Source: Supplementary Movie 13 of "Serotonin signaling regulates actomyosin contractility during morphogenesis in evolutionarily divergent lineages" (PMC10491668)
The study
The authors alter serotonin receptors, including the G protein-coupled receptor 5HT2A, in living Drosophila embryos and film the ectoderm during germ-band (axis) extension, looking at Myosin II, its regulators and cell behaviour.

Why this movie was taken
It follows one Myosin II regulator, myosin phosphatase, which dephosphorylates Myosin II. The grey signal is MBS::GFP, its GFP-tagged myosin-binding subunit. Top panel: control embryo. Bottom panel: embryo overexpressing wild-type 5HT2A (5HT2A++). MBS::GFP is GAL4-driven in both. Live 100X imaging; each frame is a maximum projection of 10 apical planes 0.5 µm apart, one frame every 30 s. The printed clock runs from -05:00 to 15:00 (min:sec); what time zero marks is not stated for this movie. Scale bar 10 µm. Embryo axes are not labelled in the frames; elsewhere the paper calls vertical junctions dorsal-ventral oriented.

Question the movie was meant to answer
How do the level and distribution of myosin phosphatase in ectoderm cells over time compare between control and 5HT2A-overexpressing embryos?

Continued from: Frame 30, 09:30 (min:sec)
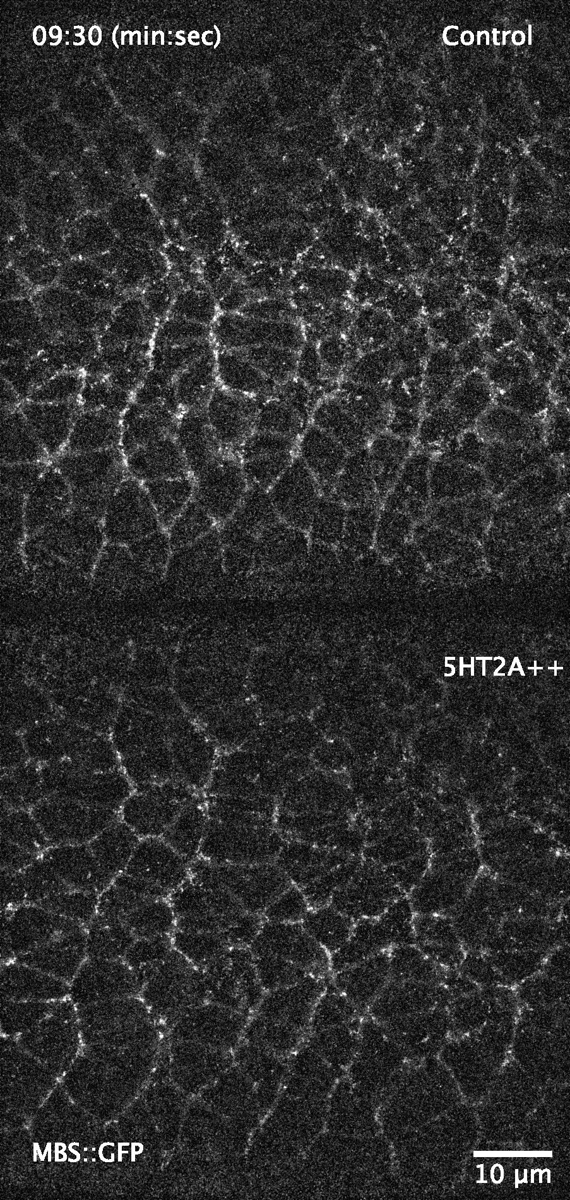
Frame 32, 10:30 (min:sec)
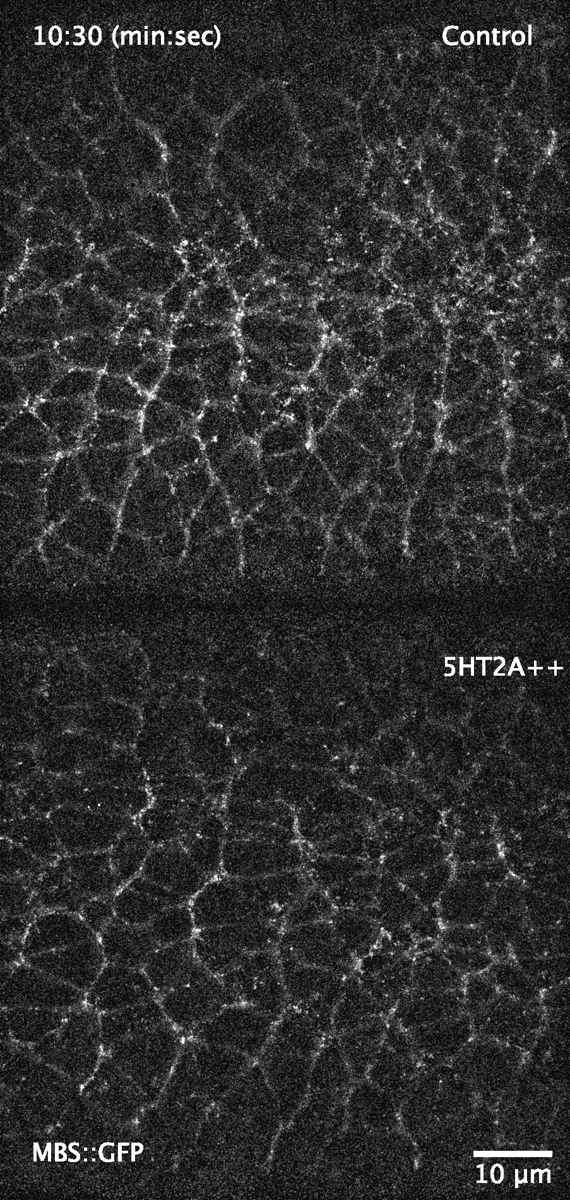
Control cells shift MBS from the hooked junction I described into an apical patch, while their aligned junctions keep the phosphatase. The hook's transverse part fragments and puncta gather over the small cells just below it, probably through a local medial actomyosin pulse, though a change in imaged depth could also do this. The run beside the flat cells persists but becomes beaded, and the next run to its left concentrates signal at a lower vertex, so the consolidation was brief. MBS also builds up on the opposite edge of the flat cells, and two runs farther right become clearer beneath dense apical puncta. Those cells remain stacked, without a further neighbour exchange. On the side the tissue earlier flowed from, large cells with faint outlines and few puncta now lie beside the small, MBS-rich ones, so phosphatase recruitment differs between regions, or that region curves out of the imaged planes.

The 5HT2A++ cells form one bright cluster at a bend in a vertical run by 10:00, and by 10:30 it has given way to a thinner curved junction. Elsewhere a bright oblique segment turns into scattered puncta. Excess receptor therefore still permits rapid local redistribution, but the apical puncta remain sparser and the overall signal lower than in the control.

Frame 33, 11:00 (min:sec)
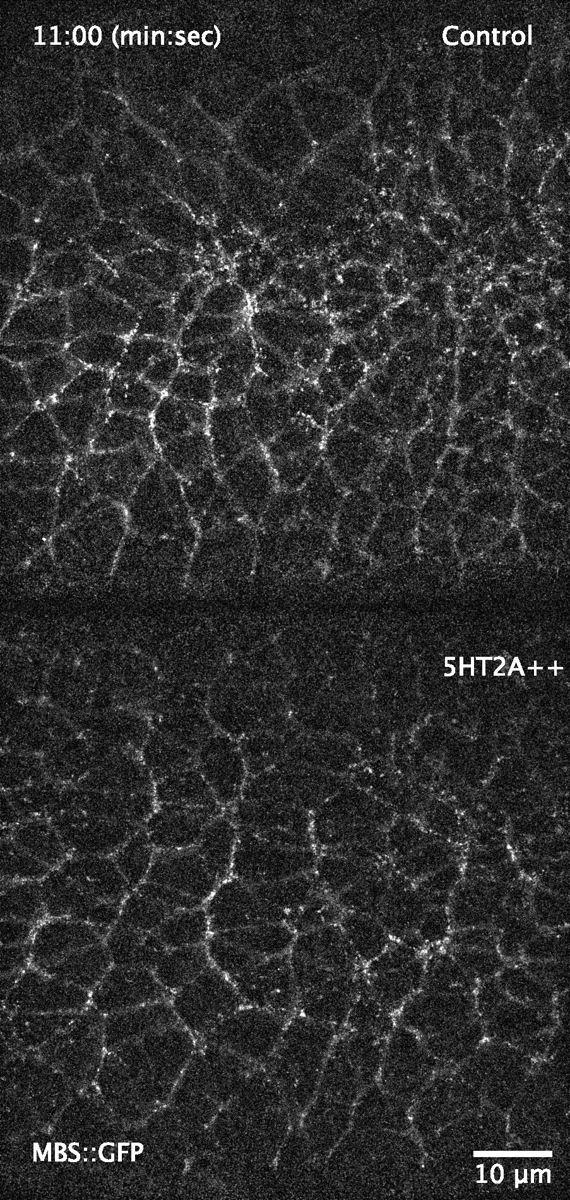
Control cells again gather MBS toward one end of the run beside the flat cells. The beaded line at 10:30 becomes a dense upper cluster with a thinner tail, and several transverse junctions now converge on it from both sides. Contraction of that short stretch could draw them together and recruit the phosphatase. The earlier fan opened again within a minute but apparently left one cell off the run, so such a pulse can be reversible for some junctions and final for others. The flat cells' opposite edge dims, so its build-up did not last. The apical patch below the former hook mostly disperses, leaving a short arc, which supports a short-lived medial pool. To the left, two vertical runs become more continuous.

The 5HT2A++ cells extend MBS along a bowed central run, thickening the thin curved junction I described last time. Farther right, a bright cluster forms along a transverse junction beside a vertical run, so strong recruitment is not confined to vertical junctions. Apical puncta stay sparser and overall signal somewhat lower than in the control.

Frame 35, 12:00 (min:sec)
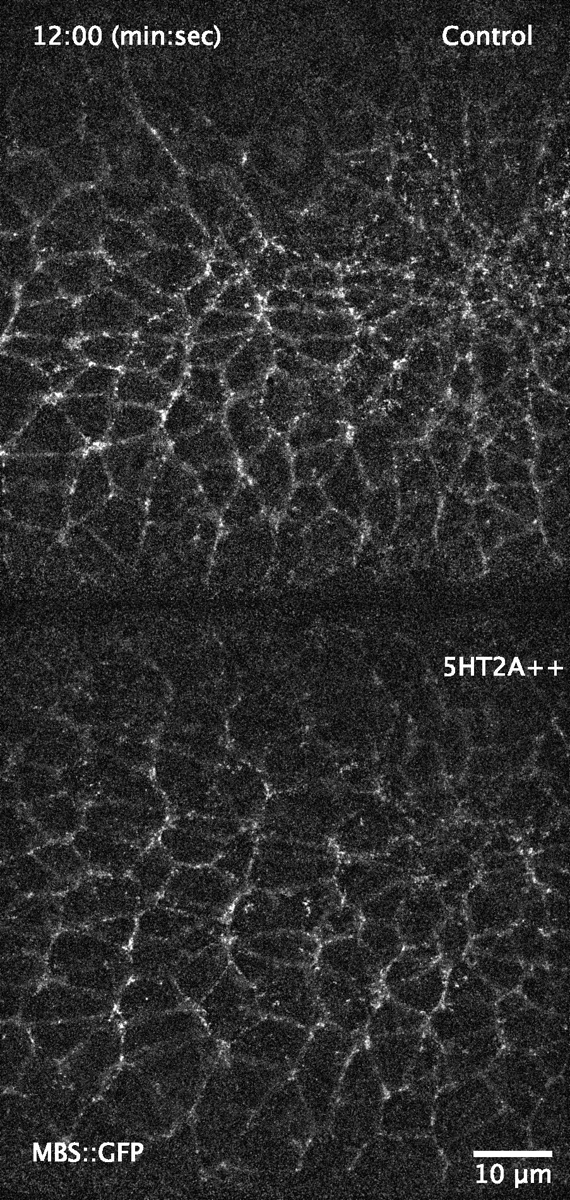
Control cells loosen the cluster without visibly losing the junction beneath it. The dense MBS patch beside the flat cells spreads into scattered puncta by 11:30, then condenses into a short junctional segment. The transverse junctions that converged there separate only slightly and still fan from this short, MBS-rich stretch, so contraction there has eased in part or is being renewed; a full reversal is not visible. The flat cells' opposite edge regains bright MBS, so its dimming was also temporary. Below and to the right, an oblique run gains bright patches by 11:30, then gives way to puncta over nearby apical surfaces, consistent with exchange between junctional and medial pools or a shift in imaged depth. A long run farther left persists.

The 5HT2A++ cells lose the bright transverse cluster within 30 s, and MBS then outlines much of a small cell beside it. The bowed central run thins into beads around one bright vertex, while a left-hand run gains patches. More transverse junctions are traceable, but cortical MBS remains weaker than in the control.

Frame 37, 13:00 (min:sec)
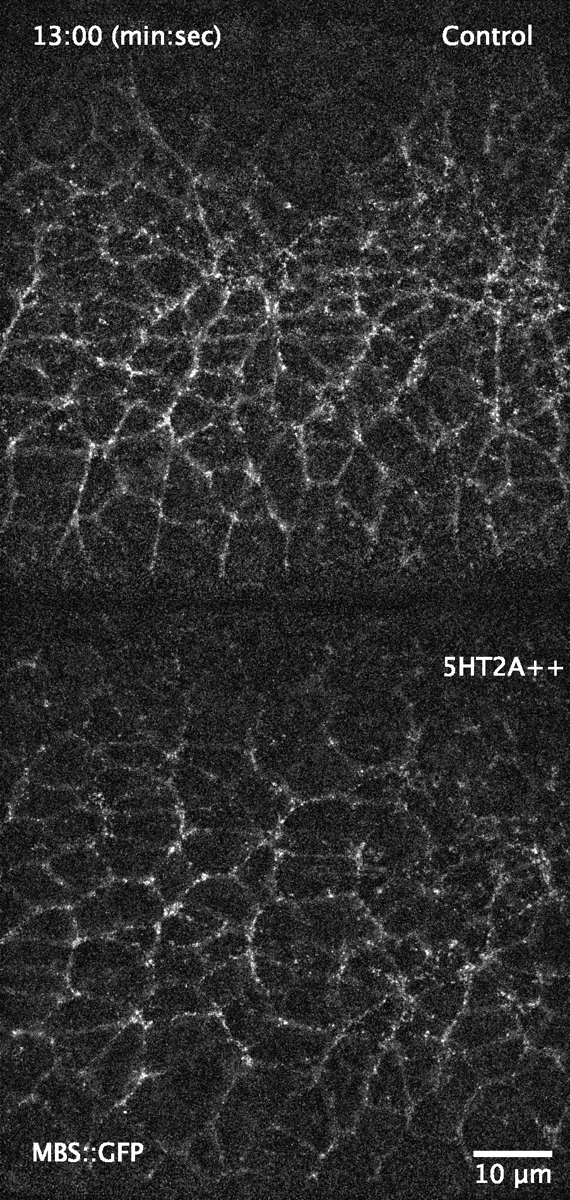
Control cells move MBS from scattered apical clusters back onto junctions. On the right, where puncta covered many small cells, a long vertical run becomes continuous by 12:30 and stays sharp at 13:00, ending at a vertex where several junctions branch. The medial pool thins beside it, as expected if a pulse subsides, though a shift in imaged depth could contribute. The flat cells' right edge bows outward by 12:30, then straightens into an oblique run, with a second roughly parallel one beyond it. On their opposite edge, several transverse junctions still converge on a short, thick MBS-rich stretch, so this gathering has lasted about two minutes, longer than the first. The cable pair outlasts these shape changes, and no further neighbour exchange can be confirmed.

The 5HT2A++ cells lose the bright central vertex between 12:30 and 13:00, leaving a beaded, curved junction along a large cell. To its right, puncta gather over several small cells, so the sparse apical signal I stressed earlier is not fixed: excess receptor still permits a local medial pool. Cortical MBS remains polarised in places but weaker overall than in the control.

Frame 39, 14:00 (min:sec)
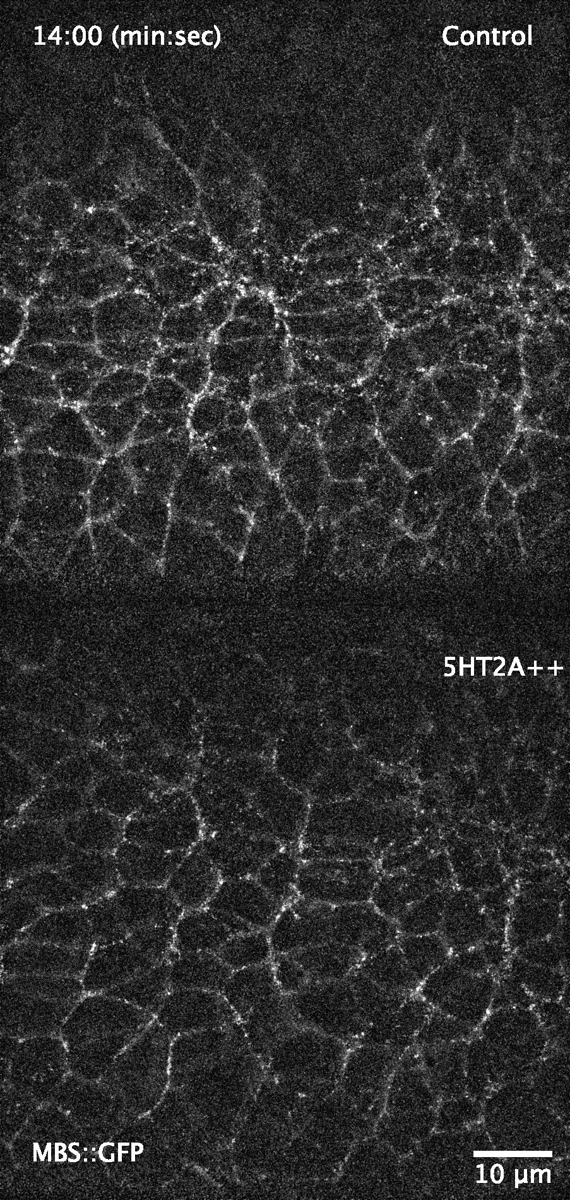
Both ectoderms keep building phosphatase-rich cables while the clusters around them turn over. In the control, the tops of the two runs left of the flat cells become joined by a thick, MBS-rich arch over a pair of small cells. The left run shifts its brightest signal to its lower end, curving around a small rounded cell by 14:00. Local contraction could gather junctions this way, although tissue flow could also bring that cell into view. The flat cells stay stacked, but the oblique run on their right edge breaks by 13:30, leaving a transient cluster. The cable pair I called durable is therefore stable mainly on its left side. The far-right vertical run persists.

The 5HT2A++ cells lose most of the puncta over the small cells by 14:00, as junctional outlines show there, so this medial pool was also brief. A right-hand vertical run becomes continuous by 13:30 and persists, while the central run links up, then dims. MBS stays polarised but weaker than in the control.

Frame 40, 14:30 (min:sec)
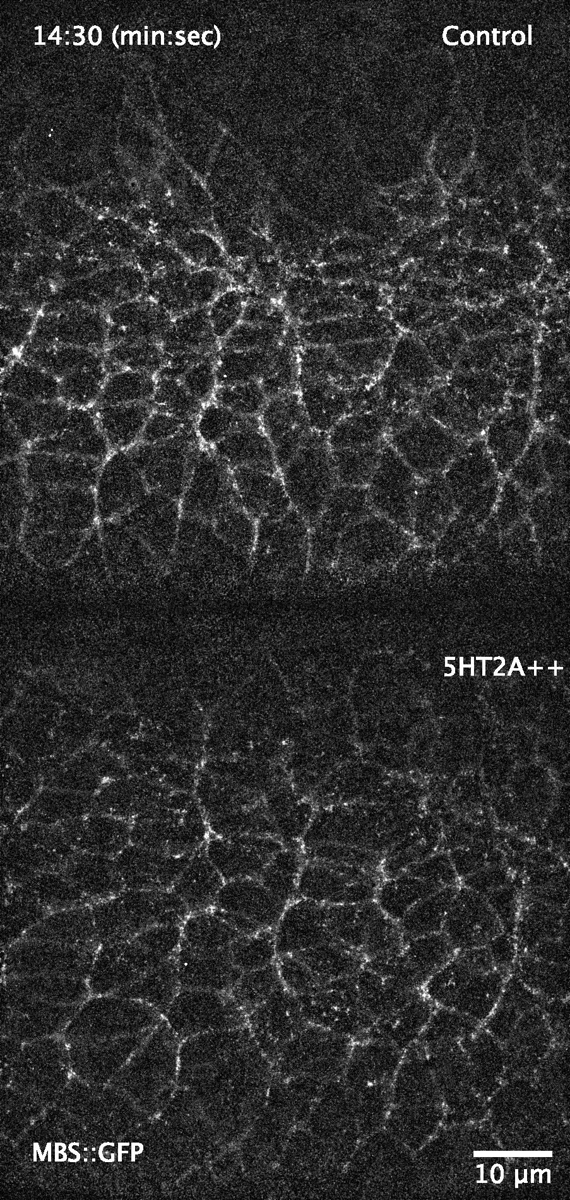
Control cells open the MBS-rich arch I described into separate junctions within 30 s. Signal now encloses a small oval cell beneath its left side, while a bright cluster remains at the top of the neighbouring run. That gathering was therefore another brief reorganisation, probably local contraction relaxing, though a change in imaged depth could also separate the lines. The run on the flat cells' left edge extends downward and joins lower junctions. On their right edge, the broken oblique run returns as an angular, nearly continuous bracket. The right side of the cable pair is thus intermittent rather than lost: MBS can disperse and reload while the cells stay stacked.

The 5HT2A++ cells also consolidate: the central run that had dimmed forms a long curve again, and the right-hand run continues around a larger cell. Puncta gather over cells just below the central run, another local medial pool. Excess receptor leaves this junctional and apical turnover possible, although overall MBS remains somewhat weaker than in the control.

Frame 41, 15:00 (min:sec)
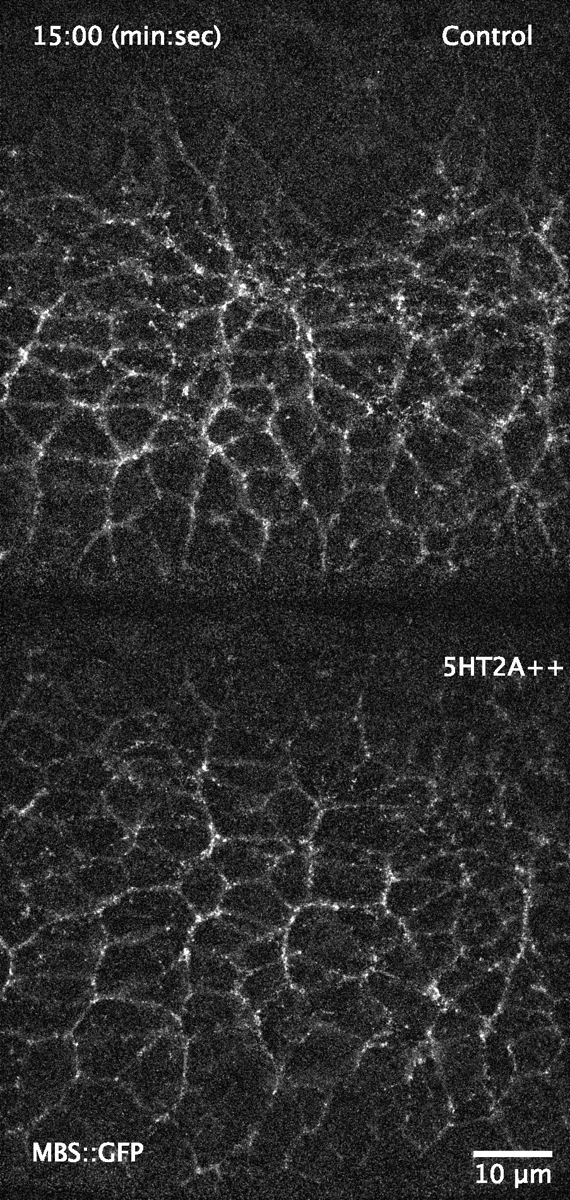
Control cells end the movie with MBS loaded on cables whose neighbouring cells keep changing shape. The small rounded cell on the left run widens within 30 s but keeps a thick MBS-rich edge and lower vertex, so a loaded junction need not be shrinking. The flat cells' left edge persists, and the tapered cell among them still ends about 4 µm short of it. The bracket on their right dims and the lower junction slants toward a punctate cluster at its end, probably another brief pulse.

The 5HT2A++ cells disperse the apical puncta below the central run, and MBS now follows the upper edge of a large cell there; the right-hand run persists.

Since -05:00, both tissues have roughly doubled their cortical MBS and kept a mildly polarised cable pool beside short-lived apical clusters, while their cells have gone from tall to equally long or longer along the body axis. Excess receptor leaves that organisation intact, with about a fifth less MBS throughout; because this proportion hardly changes, a constant difference in expression or brightness explains it as well as weaker recruitment does. A weaker brake could favour Myosin II activation, but one embryo each and GAL4-driven expression cannot settle this, and phosphatase activity is not measured.

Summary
The ectoderm extends the body axis as Myosin II shrinks dorsal-ventral junctions. Rho1 and Rok activate the motor by phosphorylation, and myosin phosphatase reverses this, so MBS::GFP shows where that brake can be recruited. At -05:00 both embryos had faint cortical MBS and tall cells, and slid at 3–5 µm per minute along the tall axis, probably pulled by the invaginating mesoderm, as in other work [PMC11081494]. By about 08:30 that slide had almost stopped and flow ran along the body axis at 2–3.5 µm per minute. Vertical outline fell from about twice the transverse length to about equal. Cortical MBS roughly doubled in both, also in regions followed with the flow. By 02:30–03:30 it formed ladder-like vertical runs with dimmer transverse junctions. From then on MBS behaved as two pools: cable-like runs lasting minutes, though often fragmenting and reloading, and clusters or apical puncta that mostly turned over within 30 s to about a minute. Beside one control run, flat cells fanned toward an MBS-rich vertex at 07:30; one cell apparently left the run then and stayed off it to 15:00, a probable neighbour exchange. A second fan lasted from 11:00 to about 13:00.

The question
The movie answers this partly. Cortical MBS rises over time in both embryos but is about a fifth lower with excess 5HT2A (73–87% of control by displayed intensity). The gap is present at -05:00 and stays nearly proportional, so it does not develop during extension. Distribution is similar: both keep vertical enrichment, at least as strong in 5HT2A++ (vertical junctions about 20% brighter than transverse, against about 10% in control late on), with fewer puncta. In the study's companion movies, Myosin II and the Rho1 sensor look about 1.4–1.5 times brighter late on in 5HT2A++ than in their controls, so phosphatase does not rise with the motor there; a weaker brake would favour that, but this is inference. One embryo each, GAL4-driven MBS and possible differences in depth mean that recruitment cannot be separated from expression, and phosphatase activity is not reported.

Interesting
1. MBS stays on cables while neighbouring control cells fan and reopen, and one cell appears to leave the cable (06:30–07:30). Phosphatase may allow myosin turnover, so that some contractions reverse and others end in an exchange. Moderately sure of the exchange, unsure of the cause. Test: co-image Myosin II and a membrane marker, track junction lengths, and cut cables by laser.

2. Apical puncta appear and fade as junctional outlines change, especially in control (08:30–13:00) and briefly in 5HT2A++ (13:00–14:00). MBS may follow medial actomyosin pulses; in the ovarian epithelium, myosin oscillation depends on ROCK and myosin phosphatase [PMC5865161]. Moderately sure, because shifts in imaged depth could mimic it. Test: separate z-planes, with a Rho1 sensor and photoconvertible MBS.

3. From about 10:30, large, faintly outlined control cells lie beside a band of small, puncta-rich ones, and by 15:00 that side is nearly dark. This could mark regional contractility or cell rounding at division, or simply tissue curvature. Low confidence. Test: image deeper, with histone and region-specific markers.

